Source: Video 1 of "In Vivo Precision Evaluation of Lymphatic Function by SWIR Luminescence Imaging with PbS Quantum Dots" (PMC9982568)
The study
The authors inject a luminescent tracer into the skin of living, anaesthetised Sprague-Dawley rats and image the lymphatic system in shortwave infrared light, in normal tails and hind limbs and in tails with surgically induced lymphedema. They compare lead sulfide quantum dots (PbS Qdots) with the clinical dye indocyanine green (ICG).

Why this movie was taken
It belongs to the imaging of the normal, unoperated tail, seen from the side. 20 µl of tracer was injected intradermally at the end of the tail. By its number this is the PbS Qdots recording; the matching ICG tail recording is Video 2, and no label in the frames confirms the tracer. Excitation is at 808 nm and only light above 1,250 nm is recorded, with an InGaAs camera. Single grey-scale view: brighter means more tracer luminescence. A ruler lies in the field. The stills in the paper cover 1 to 4 min after injection; the movie's frame interval and exact times are not given.

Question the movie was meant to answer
Where does the tracer go in the tail after injection, how fast, and how is its signal distributed along and across the tail?

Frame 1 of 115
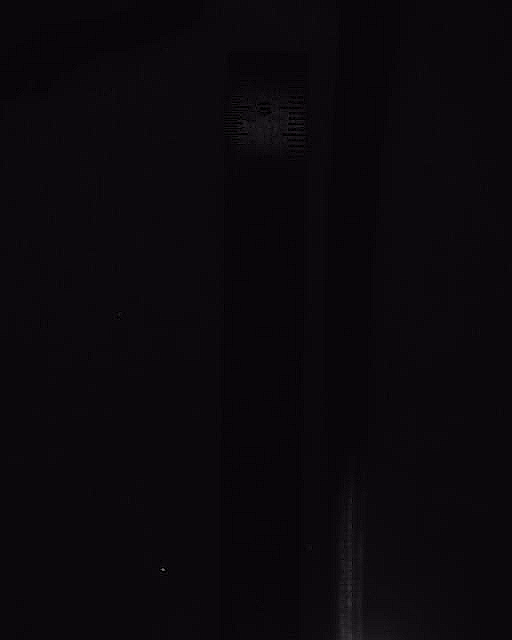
The lymphatics of a living rat's tail are starting to carry tracer away from its tip. In rodent tail skin, a network of blind-ended initial lymphatics takes up interstitial fluid, along with particles too large to enter blood capillaries easily. This network drains into deeper collecting vessels that run lengthwise toward the tail base. Valves keep the flow headward, while contraction of the vessel-wall muscle and the pressure of the injected fluid can drive it. The injection, presumably of PbS quantum dots, loads this system at one end, so the advancing luminescence tests how fast lymph travels and by which routes.

Transport is already under way. The distal tail carries luminescence that fades headward, while the tail beyond is dark, so tracer has not reached there in detectable amounts. A glow at the distal edge of the field probably spreads from the injection depot just outside it. The signal forms a lengthwise band with a brighter streak and a fainter one alongside, which suggests vessels rather than even spread through the dermis. Diffusion alone would be too slow to carry nanoparticles this far within minutes, but injection pressure may have pushed some of this first filling. Fine cross-striping along the band probably reflects the tail's scale rings, not vessel segments.

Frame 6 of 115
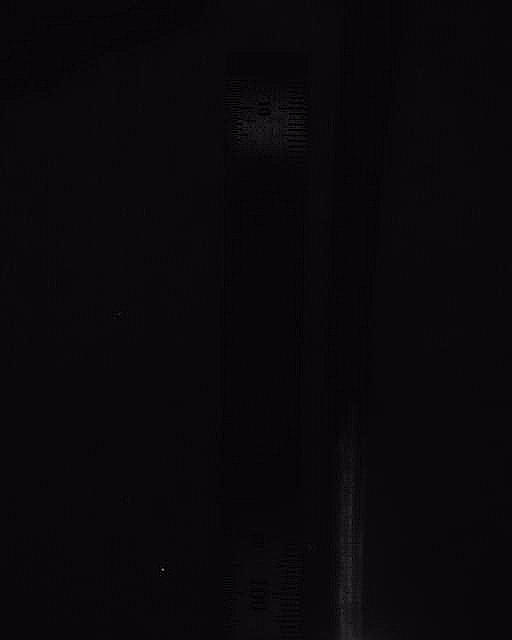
The tail lymphatics are carrying tracer farther headward. By the ruler in the field, the detectable front moves about 8 to 9 mm toward the tail base over these frames and does not fall back. The middle of the filled stretch gains signal, while the part nearest the tip dims slightly. Over half of the advance comes in the first visible step, just as the tail shifts sideways by about 1 mm and the glow beside the injection end drops sharply. Handling at the tip may therefore have pushed part of this filling, or changed the view of it, but no hand or needle is visible.

The luminescent band lengthens without clearly widening, which favours flow confined to lengthwise vessels over spread through the dermis. At the front, the signal narrows to a faint thin streak slightly to one side of the main one, probably because one vessel fills ahead of its neighbours.

The front keeps advancing after the tail has settled, so pressure from the injected fluid or pumping by the vessel walls must also be considered. No separate packets of lymph point to contractions. The front fades gradually into the dark tail, so part of its advance may be dilute tracer becoming bright enough to detect. Without a known frame interval, this is a distance and not a lymph speed.

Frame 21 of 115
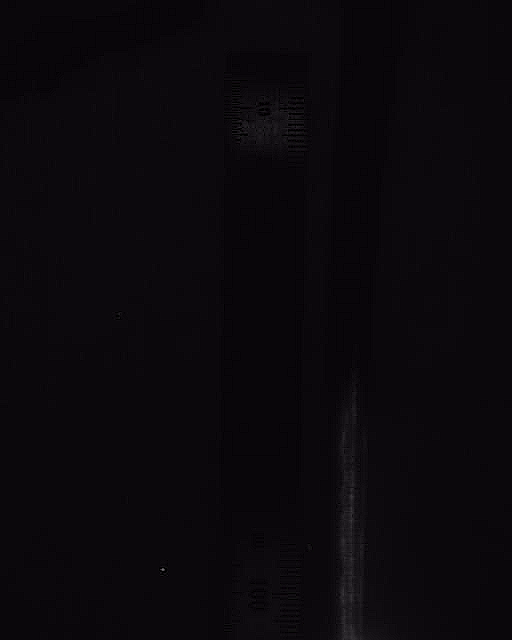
The tail lymphatics keep moving tracer headward, and the vessels behind the front are loading strongly. The front gains roughly another centimetre toward the tail base in small, uneven steps. That is as far as it moved in the first few frames but spread over three times as many, so, if the frame interval is constant, the advance is slowing. The thin leading streak, barely detectable before, is now clearer and continuous with the band behind it. It is probably one lymphatic vessel that leads its neighbours.

Behind the front, the signal in the middle of the filled stretch rises by nearly half, and the stretch just headward of it gains several-fold from near darkness. Luminescence therefore becomes more even along the filled tail. The band has barely widened and its lengthwise streaks persist, which further supports transport along vessels over spread through the dermis. Some blur around the streaks could be scattered light or tracer in the finer skin network.

Nothing separates into travelling packets, so wall contractions remain unproven. Continuous filling that slows with time would fit pressure from the injected fluid, though pumping too brief or too small to resolve here could contribute.

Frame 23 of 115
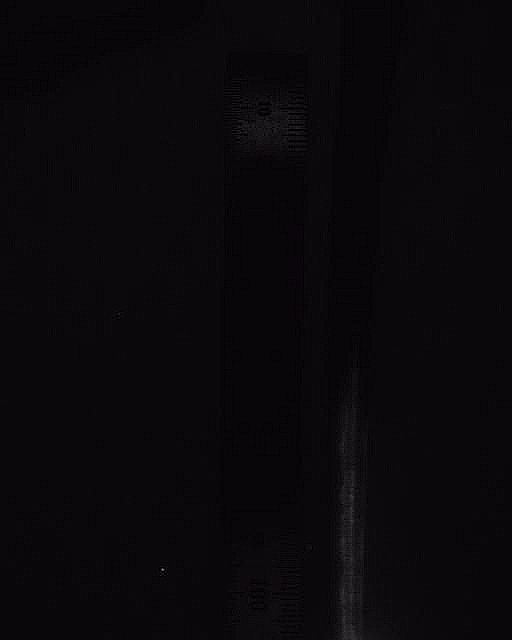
The tail lymphatics still pass a little tracer headward in this short interval. The faint leading streak reaches about 2 to 3 mm farther toward the base, and the filled stretch behind it is brighter by several per cent, continuing the earlier trend. One image is weak evidence by itself, because the faint end of the streak flickers by almost as much.

The leading streak still reaches farther headward than the signal beside it, which supports the earlier reading that one vessel fills ahead of its neighbours. The filled length holds its signal without slipping back toward the tip. Closed valves or sustained pressure from the injected fluid could explain that, but this interval is too short to separate them. No packet of tracer leaves the front, so there is still no sign of a wall contraction, though a resting phase between contractions would look the same.

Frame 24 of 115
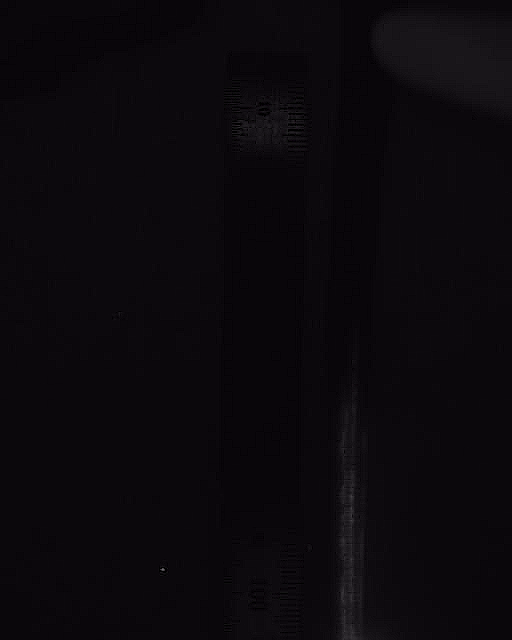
The tail lymphatics show no clear change in this single step. The leading streak still fades out at about the same level, and small differences in its brightness are within flicker, so neither a surge of lymph nor a slip back toward the tip is detectable.

The broad, smooth glow that appears beside and partly over the tail near its base is not tracer arriving. It appears all at once, lies mostly outside the tail, and is separated from the filled vessels by a long dark stretch. It is probably the experimenter's fingertip or an instrument made visible by stray light.

Its arrival matters because pressing or stroking skin is known to squeeze lymph along valved vessels. The tail has not visibly shifted and contact cannot be judged here, but any faster headward filling after this could come from handling rather than the vessels' own pumping.

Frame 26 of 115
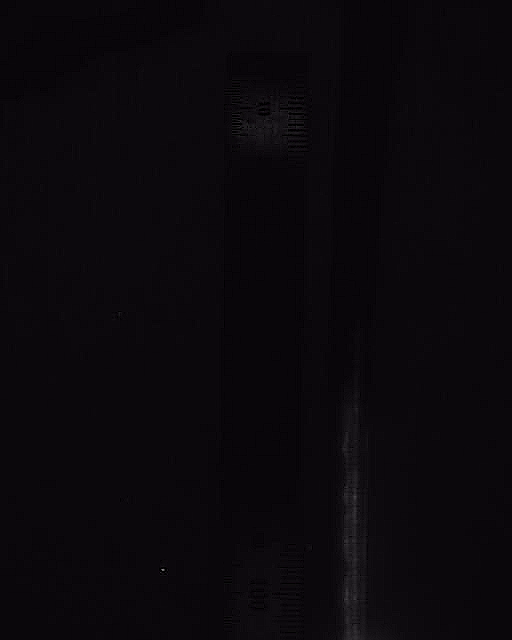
The tail lymphatics show no clear headward surge after the brief intrusion near the tail base. The glow there has gone without leaving luminescence in the nearby tail, which supports the earlier reading that it was a fingertip or instrument and not tracer.

The filled stretch now lies slightly to one side of its former position, by a similar amount along its length, and its brightest streak sits nearer the middle of the band. The whole tail was therefore probably nudged or slightly rolled, bringing the same vessels to a different angle. A real shift of lymph between neighbouring vessels is possible, but this sideways movement makes that hard to claim.

The faint leading streak still ends at about the same level, perhaps a little dimmer within flicker. Any contact thus did not detectably squeeze tracer forward. That is unsurprising if it was near the base, since pressing there would act on vessels that tracer has not yet reached.

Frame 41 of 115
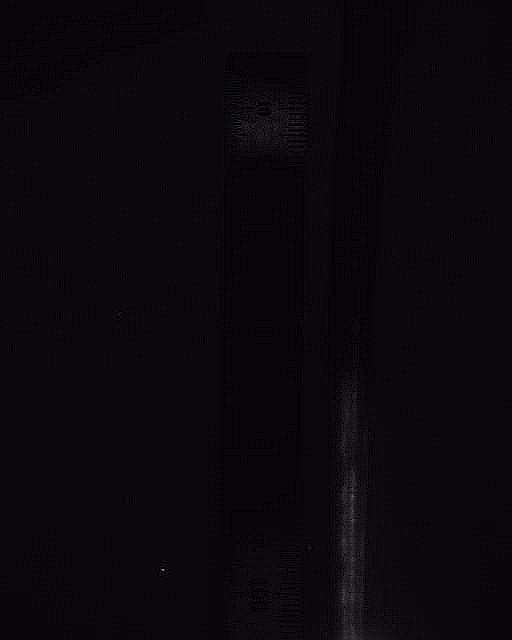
The tail lymphatics keep loading with tracer although the front hardly moves. The vessels behind the front brighten by about a quarter over this interval, much more than the flicker of about one per cent, while the main front gains only a millimetre or two. Tracer is thus still entering from the tip. The tail has slid back to where it lay before the brief shift. The broader part of the signal nearly catches up with the thin leading streak, which is no brighter and perhaps fainter, so vessels beside the early leader are probably filling too.

The loaded stretch has also become less even. A narrow bright streak in the distal part drops to a dimmer level partway along, and the step deepens because the distal side gains nearly 30 per cent while the dim stretch gains only a few per cent. The step stays at about the same place. A travelling packet of lymph should have carried it headward, so a fixed feature is more likely: a valve, a branch sharing tracer between vessels, or a vessel running deeper, where tissue weakens its light. These frames cannot separate those possibilities. Steady loading with no repeated pulses still leaves injection pressure and wall pumping both possible.

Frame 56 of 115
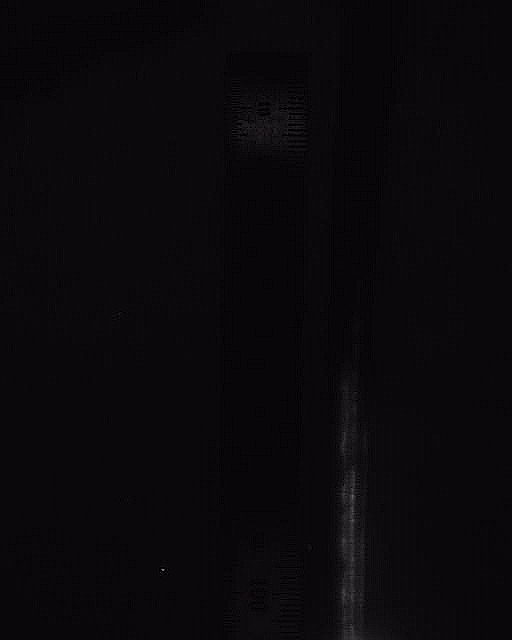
The tail lymphatics continue to load while their main front stays almost still. The bright distal stretch gains about 10 per cent over these fifteen frames and the stretch headward of the step about 17 per cent, while the main front moves a millimetre or less. Only a very faint wisp ahead of it becomes easier to follow. Early frames brought a clearer advance, so, if the frame interval is constant, headward extension has slowed much more than filling. Fading injection pressure would fit this, as would tracer too dilute to detect at the front. Because the vessels behind brighten, lymph has not stopped: tracer enters this stretch faster than it leaves.

The drop in brightness partway along stays in the same place and keeps the same relative depth, which further weakens the idea of a travelling packet. Headward of it, the clearest remaining streak lies to one side of the bright distal one. Tracer may therefore continue mainly in a neighbouring vessel, through a branch, while the brighter vessel ends, dives deeper or is held at a valve. Video compression may exaggerate the sharpness of this edge. No repeated pulses appear, so vessel pumping remains unproven.

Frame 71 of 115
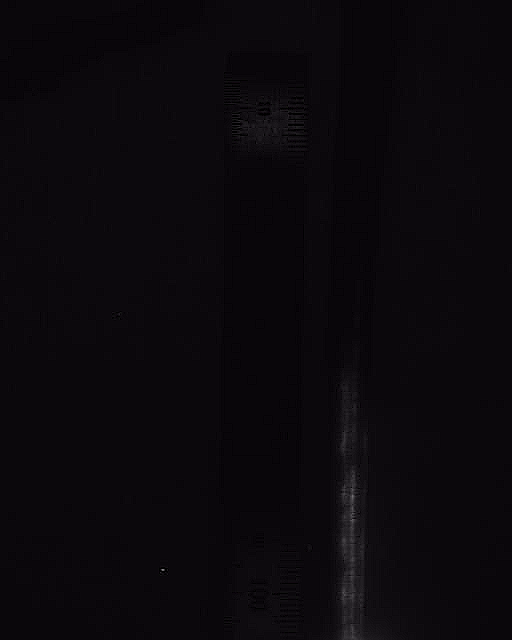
The tail lymphatics extend no farther, yet they are still filling. The front fades out at nearly the same level throughout these fifteen frames, while the loaded vessels on both sides of the step brighten by a further 10 per cent or so, smoothly and well above flicker. The stretch nearest the tip gains less. The tail is nearly still, so a change of view is an unlikely cause. Tracer is therefore still arriving faster than it leaves, and the fixed front need not mean that lymph has arrested: the fluid ahead may carry too little tracer to see.

The drop in brightness partway along and the offset streak headward of it stay put, which supports a fixed anatomical cause such as a branch, a valve or a change in depth. A faint, separate streak persists along one flank of the main band, probably another lymphatic vessel carrying little tracer or lying deeper. With a smooth rise and no packet leaving the front, strong pumping is not evident here, but weak or infrequent contractions could be missed.

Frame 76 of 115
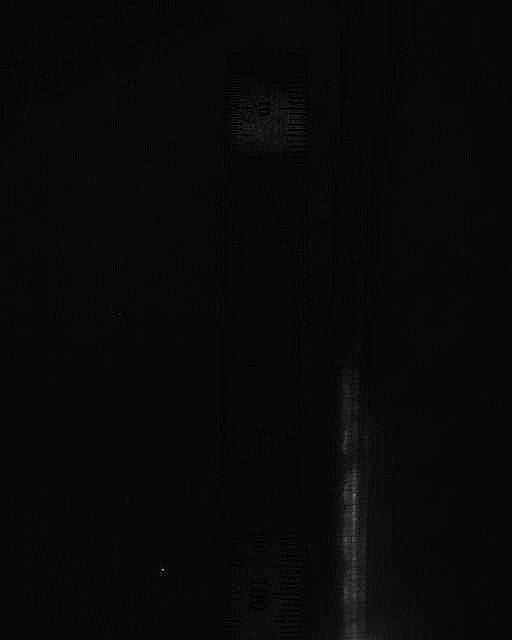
The tail begins to move, mainly at its distal end, while the lymphatic front stays at about the same level. The vessels nearest the tip shift sideways by about 0.6 mm and those in the middle by about 0.2 mm, with the streaks keeping their spacing, so this is movement of the tail and not lymph crossing between vessels. The streaks blur briefly as it moves, then sharpen.

The middle and headward parts of the filled stretch brighten by roughly 6 to 16 per cent in the last step, while the end nearest the tip dims by about 5 per cent. A gain this abrupt, coming with movement, is most simply a changed angle of view, though a small push of lymph toward the base would also shift signal this way. The front gains less than a millimetre, so a surge is not shown.

The drop in brightness and the offset streak headward of it persist through this movement, and the dim stretch keeps about half the brightness of the stretch behind it. A fixed anatomical cause therefore still fits best, but does not tell a branch or valve from a deeper-lying vessel.

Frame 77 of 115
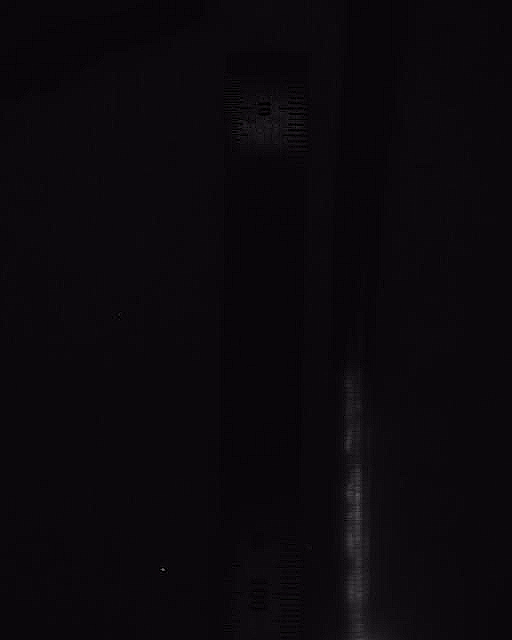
The tail itself moved in this single step, while its lymphatics show no detectable headward transport. The loaded vessels shift sideways together, slightly more toward the tip than at the front, so the tail probably swung or rolled a little. The front still fades out at about the same level, and the drop in brightness partway along moves sideways with the vessels without travelling along them. This fits the fixed anatomical cause proposed earlier.

The narrow bright streak in the distal part becomes softer and dimmer, and the faint flank streak is harder to see. Motion blur or a slightly different viewing angle could explain both, so this is not good evidence that a vessel contracted or emptied. A small movement under anaesthesia, breathing or handling could have caused the shift, and the frames cannot tell which. Tail movement can squeeze lymph through valved vessels, but no surge follows within this step.

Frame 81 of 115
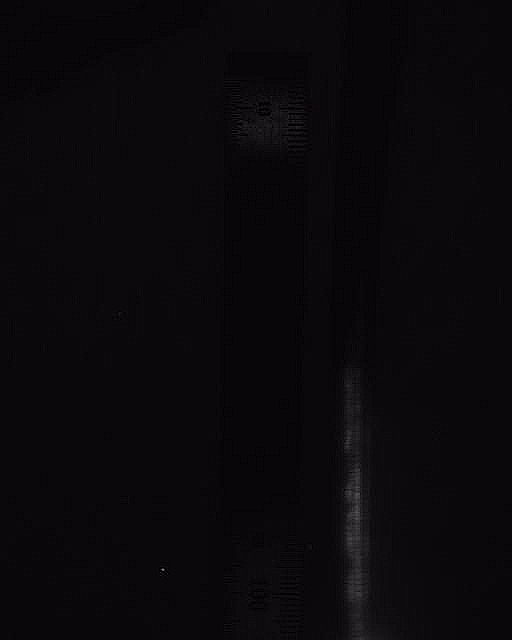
The tail keeps rocking while signal in its lymphatics shifts toward the base. The end nearest the tip dims by about 15 per cent, while the dim stretch beyond the step gains nearly 20 per cent and the vessels headward of that about 10 per cent. The front itself stays at about the same level. In the middle of this interval the tail swings back by about half a millimetre and then out again.

Two causes fit. Bending or rolling could squeeze lymph headward through valved vessels, as tissue movement is known to do, or it could turn the distal vessels away from the camera and bring the headward ones into better view. The movement happens at the same time, so these frames cannot separate them.

The narrow distal streak and the faint flank streak sharpen when the tail swings back and soften again as it moves out. This strengthens the earlier view that their blurring at frame 77 was not a vessel contracting, although video compression could blur fine streaks in the same way. The drop in brightness keeps its place along the tail.

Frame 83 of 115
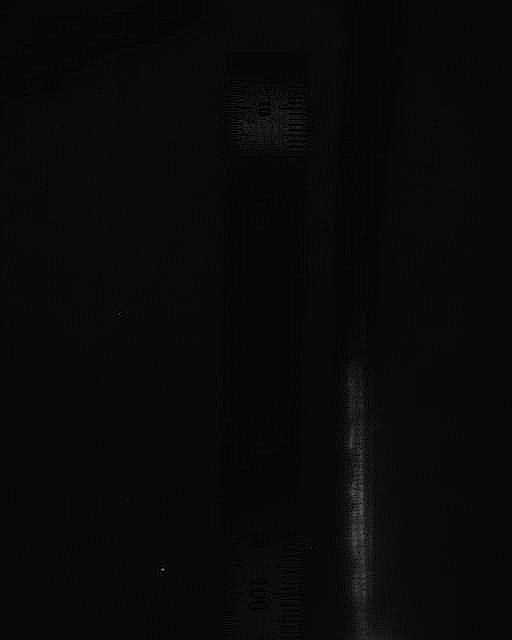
The tail swings farther out, and the signal in its lymphatics again shifts toward the base. The loaded vessels move together by about 0.6 to 0.8 mm away from a ruler that stays still, so the animal's tail moved and not the camera. The end nearest the tip loses about a quarter of its signal, while the dim stretch beyond the step gains nearly a fifth and the vessels headward of it gain somewhat less. The step is therefore shallower. Squeezing of lymph headward would do this, but so would bending of the distal tail out of the light or a slight roll, so fresh transport is possible but not shown.

The front gains about a millimetre, part of which is the tail itself sliding slightly headward. The streaks are finer again, and the main distal streak can now be followed faintly past the drop in brightness, alongside the offset streak. This weakens the earlier suggestion that the brighter vessel ends or is held at a valve there; probably two neighbouring vessels overlap lengthwise, with the main one dimmer beyond the drop, perhaps because it runs deeper. No packet of tracer leaves the front after the movement.

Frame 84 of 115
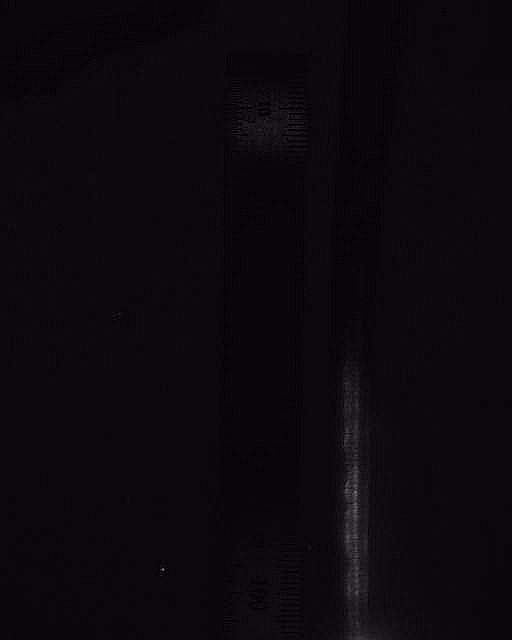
The tail swings back toward the stationary ruler in this single step, and the whole filled stretch of its lymphatics looks brighter. The gain is about a tenth or more almost everywhere and largest near the tip, so a better angle of view explains most of it; lymph could not easily load every stretch at once. The middle of the tail returns almost to where it lay before these movements, but the distal end stays over a millimetre to one side, so the tail has settled in a slightly different pose. A twitch, breathing or handling could have done this; the cause is not visible.

Compared with the vessels before the movement began, the distribution has nevertheless changed: the headward stretches are brighter, the end nearest the tip is dimmer, and the step is shallower. Headward displacement of lymph during the movement and the new pose could each contribute. The front gains less than a millimetre.

Two lengthwise streaks can now be followed side by side through much of the filled stretch, one of them continuing past the drop in brightness. This supports the reading of neighbouring lymphatic vessels that overlap, probably seen better because the tail also rolled a little. The glow at the distal edge looks somewhat stronger, most simply because the view of the nearby injection depot changed. No packet of tracer moves headward from it.

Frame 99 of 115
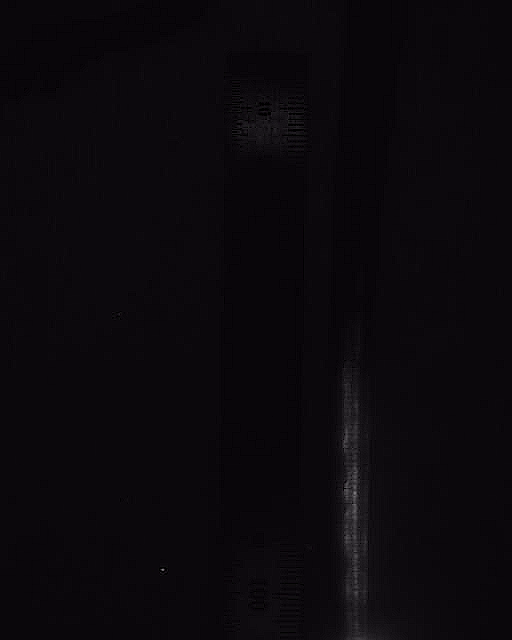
The tail lymphatics are passing tracer headward again. With the tail nearly motionless, the dim stretch beyond the step and the vessels just headward of it brighten by nearly a fifth, while the bright distal stretch gains only about 4 per cent. The headward part fills several times faster per frame than it did just before the tail moved, mostly in the first part of the interval. A change of view is now an unlikely cause, so lymph is probably flowing into these vessels, perhaps because the movement eased or opened a path for it.

Ahead of the brighter front, a faint streak becomes clearer and lengthens by several millimetres, then persists. It lines up roughly with the main distal streak and not with the offset one. The vessel that dims past the drop in brightness may therefore be the one leading, which fits the earlier picture of two overlapping vessels. Compression may have delayed when such faint signal shows, but it should not make the headward stretch gain so much more than its neighbour.

The step in brightness is now much filled in, so whatever causes it does not block flow completely. No packet moves along the vessels, so residual pressure and weak wall pumping both remain possible.

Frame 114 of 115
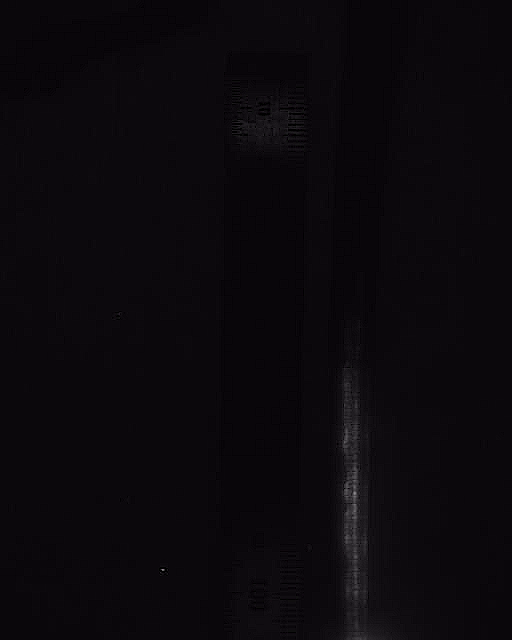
The tail lymphatics go on filling slowly behind a front that has stopped advancing. The vessels headward of the former step brighten by about 8 per cent more and the bright distal stretch by about 3 per cent, with the tail nearly still. The rise is slower than in the previous interval, so filling is tapering off. The faint streak ahead of the brighter front ends at about the same level and is neither clearly longer nor brighter, though its edges are softer.

Continued loading without extension suggests that tracer still moves toward the base but reaches the front too dilute, or too slowly, to push the detectable edge farther. It argues against complete arrest of lymph. The paired streaks keep their places and spacing and the band does not widen, so tracer remains mostly within lengthwise lymphatic vessels, with little detectable leakage into the surrounding skin.

A fast early advance followed by slower and slower loading would fit injection pressure that drove tracer in and then faded. In other rat tails, lymph transport was likewise stronger in the first 2 to 5 minutes after a tip injection than later (PMC3744037). Weak wall pumping would still look the same here, because no pulses are resolved.

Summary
Lymphatics in the rat tail take up injected tracer, presumably with interstitial fluid, and carry it headward. In rat tails, two chains of collecting vessels run lengthwise beside the lateral veins (PMC7125298). At frame 1 the distal tail was already loaded for about 30 mm of the field, by the ruler. By frame 24 the main front lay nearly 20 mm farther toward the base, with a thin vessel leading. The front then almost stopped until the tail moved.

Only the front reached a plateau. The vessels behind it kept brightening: between frames 26 and 71 the bright distal stretch and the vessels headward of it each gained more than half. The tail moved around frames 74 to 84; the end nearest the tip dimmed and the headward stretches brightened. Over frames 84 to 99, with the tail still, the headward stretches gained nearly another fifth and the faint front moved several millimetres. Loading then slowed to frame 114. Movement may have helped lymph headward, but the tail also settled in a new pose. No pulses identify the driver.

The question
The movie answers this partly. Tracer goes headward from the tail tip in a narrow lengthwise band, shown by comparing frames 1 and 24, which fits lymphatic vessels better than spread through skin. The filled length in view grows from about 30 mm to between 50 and 59 mm, depending on how faint a signal is counted, mostly before frame 24. Frame times are unknown and about a third of the frames repeat the one before, so no speed can be given. Along the tail, signal is uneven, with a fixed step (frame 71), then more continuous (frame 114). Across it, tracer occupies two or more neighbouring streaks with little widening. Dimmer tracer farther headward may be undetected, and compression probably sharpens the front. Tracer identity and superiority to ICG cannot be judged.

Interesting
1. Neighbouring vessels may fill unequally. A thin streak leads at frame 24, and two streaks overlap by frame 114. In other rat tails one of the two collecting vessels fills first (PMC3744037). Those vessels lie on opposite sides, so the streaks in this side view may instead be branches or smaller lymphatics on one side. Confidence is moderate. Imaging from several sides, then staining lymphatic endothelium in tail sections, would test this.

2. The brightness step seen at frame 71 is partly filled by frame 99: the dim stretch rises from about half to about two thirds of the brightness behind it. Some of this comes while the tail moves, but some while it is still, so delayed filling past a valve or branch is likely to contribute. Confidence is moderate to low. Imaging an immobilised tail and mapping valves and vessel depth in cleared tissue would test this.

3. The front stalls while the vessels behind it go on loading, and loading speeds up after the tail moves. Fading injection pressure with dilution at the front could explain the stall, and squeezing by movement the renewed filling. Confidence is low to moderate. Varying injection pressure, bending the tail deliberately, and blocking vessel contraction would test this.

